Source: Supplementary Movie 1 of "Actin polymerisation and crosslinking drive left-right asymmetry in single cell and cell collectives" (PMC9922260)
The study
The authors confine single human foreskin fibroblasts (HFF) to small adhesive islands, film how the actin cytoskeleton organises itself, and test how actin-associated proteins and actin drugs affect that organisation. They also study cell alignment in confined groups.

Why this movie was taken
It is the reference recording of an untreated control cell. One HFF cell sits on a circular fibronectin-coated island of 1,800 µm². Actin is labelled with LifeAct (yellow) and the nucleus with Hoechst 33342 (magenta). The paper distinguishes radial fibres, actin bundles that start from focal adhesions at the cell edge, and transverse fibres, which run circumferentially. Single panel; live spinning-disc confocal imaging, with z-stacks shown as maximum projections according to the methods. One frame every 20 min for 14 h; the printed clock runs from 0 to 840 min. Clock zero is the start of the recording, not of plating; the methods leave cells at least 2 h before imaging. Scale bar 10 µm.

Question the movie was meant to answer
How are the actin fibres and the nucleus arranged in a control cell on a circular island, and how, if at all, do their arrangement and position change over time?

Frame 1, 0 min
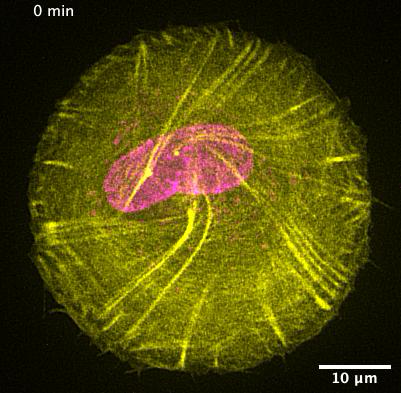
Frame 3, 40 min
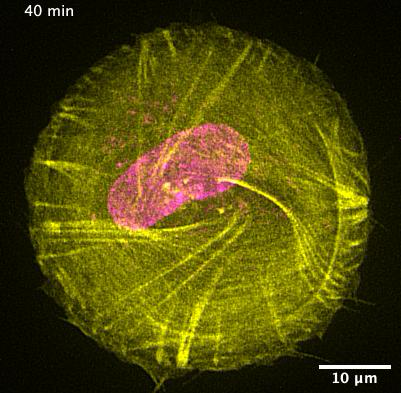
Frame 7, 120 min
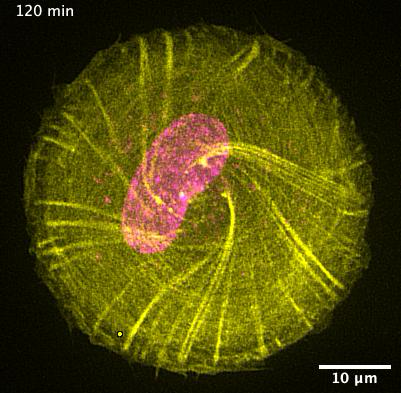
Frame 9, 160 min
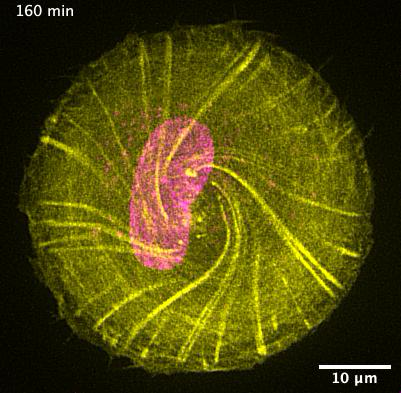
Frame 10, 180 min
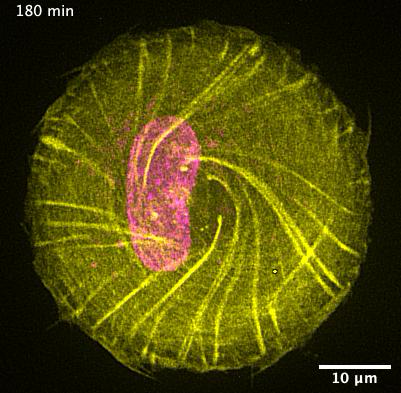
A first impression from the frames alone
The zone of long, hooked radial fibres appears to travel round the cell with the nucleus, while individual roots stay put. Seen: long curved fibres are densest at the lower side at the start, at the lower right near 160-200 min, at the left near 400-480 min, at the lower side again at 580-660 min and on the right at 720-840 min. In each period the nuclear notch faces roughly the same sector. The 220-300 min stage fits less well, because many fibres also run over the nucleus from the left. After one turn the configuration nearly recurs: 840 min resembles 220-240 min, with the upper bundle hooked to the notch, a right-hand fan and a left fibre over the nucleus. Inference: since outer ends barely move, a travelling pattern would have to be a wave of fibre extension and loss running anticlockwise at the periphery, not rigid rotation of fibres. The simplest alternative is geometry: an off-centre nucleus leaves more room on its concave side, and fibres over the nucleus are harder to see.

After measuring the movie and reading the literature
Long actin fibres shift as the nucleus orbits
In one fibroblast on a round island (1 of 1 cell testable), the sector where rim-anchored actin fibres reach far inward shifts weakly round the cell with the off-centre nucleus, clearly only in the second half of the film, and most of that shift is what curved fibres would show if they reached further where the nucleus is out of the way.

A fibroblast on a round island carries bundles of actin that start at the rim and curve inward. The reader suggested that the sector with the longest, hooked bundles travels round with the nucleus while the roots stay put. This is one cell and 1.27 nuclear turns, and the link to the nucleus is significant only in the second half of the film (p=0.002-0.007, against 0.19-0.26 in the first half).

The roots do stay put: near the rim the angular pattern correlates 0.75 from frame to frame at zero shift. Further in, where only long fibres reach, a component turning with the nucleus adds 13% of variance to a fixed pattern, against 2% when turned the other way (p=0.015). Counting long fibres by their roots gives 8% (p=0.025); the number of roots gives no significant effect, and nor does rotation in the middle annulus. So inward reach shifts, weakly, on top of a larger static pattern.

Two details of the observation fail. Long fibres are rooted about 120 deg ahead of the nucleus in its direction of travel, not opposite it, and in three of the six stages their mean direction is over 100 deg from the opposite sector. And 840 min does not repeat 220-240 min fibre by fibre; its coarse inner profile resembles 280-340 min.

The likeliest cause is ordinary. Fibres here spiral anticlockwise as they go inward. If each follows the median spiral until it meets the nucleus, the free path is longest for roots 60-240 deg ahead. This term recovers 62-65% of the rotating gain and fails with the spiral or the nuclear path reversed. Fibres are not simply harder to see over the nucleus: synthetic lines are found equally well there. Against it, a free profile fits better, a stronger spiral than measured fits slightly better, and total fibre length is not short at 240-270 deg. An apparent delay of 40-60 min behind the nucleus fits about as well as an angular offset of -30 deg. Cause is therefore untested.

The other movies do not settle it. None of three cells in two measured movies shows a significant anticlockwise sector, but none has a labelled nucleus, so the claim itself is not testable there.

The paper and supplements, as far as read, report tilt and swirling, not length by sector. A reviewer noticed bundles apparently anchored to the travelling nucleus. Jalal 2019 already showed nuclei turning with swirling actin. What is left is a weak, one-cell modulation, mostly geometric, of low interest until repeated in many cells.

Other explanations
1) Chance from persistent sectors in one 1.27-turn record (about 20%): whole-film p 0.002-0.025 under block time shifts, but several measures were tried, the first half fails, and static sectors dominate.
2) Advection of inner tips by swirling (about 15%, may add to geometry): best inner speed 48 deg/h exceeds the 33 deg/h orbit; clockwise streaks are visible in the enucleated LatA map. Against: counting by root keeps the effect and the frame-to-frame inner shift is near zero.
3) Poorer detection over the nucleus (about 5%): synthetic lines found equally inside and outside (0.52 v 0.48; 0.98 v 1.00); effect stays with the nucleus masked. Thin real fibres lost in projection not excluded.
4) Autonomous rotating wave of fibre growth and loss (about 5%): not excluded, but no significant rim rotation or root-count rotation and no significant rotation in the enucleated control (low power, 1 cell).

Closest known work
Nearest: PMC6432717 (Jalal 2019; passages opened). Same HFF cells and 1800 um2 islands; nuclei rotate counter-clockwise with actin swirling, enucleation leaves swirling intact, so they hold that nuclear rotation follows swirling. Left as new: only an angular map showing fixed roots with inward reach weakly tied to nuclear position, in 1 cell.
PMC12387757 (passages opened): Caco-2 nucleus and cytoplasm rotate clockwise at about 50 deg/h, driven by dorsal concentric actomyosin; not about radial fibre length in the passages read.
PMC10942803 (passages opened): biased organelle and actin positions about the nucleus-centrosome axis in C2C12 cells; not a time course of fibre reach.
PMC9922260: source, opened. Other search hits not opened.

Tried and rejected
Rim rotation: none clear (gain 0.016; free-path correlation 0.16, p=0.086). Straight-path geometry: weaker. Detection loss over the nucleus: rejected. Delay of fibres behind the nucleus: cannot be told from an angular offset. Fibre-level recurrence: not found, although the same measure gives 0.43 for neighbouring frames. First traces ran on past the innermost point and were cut there. One run printed nothing and was redone.

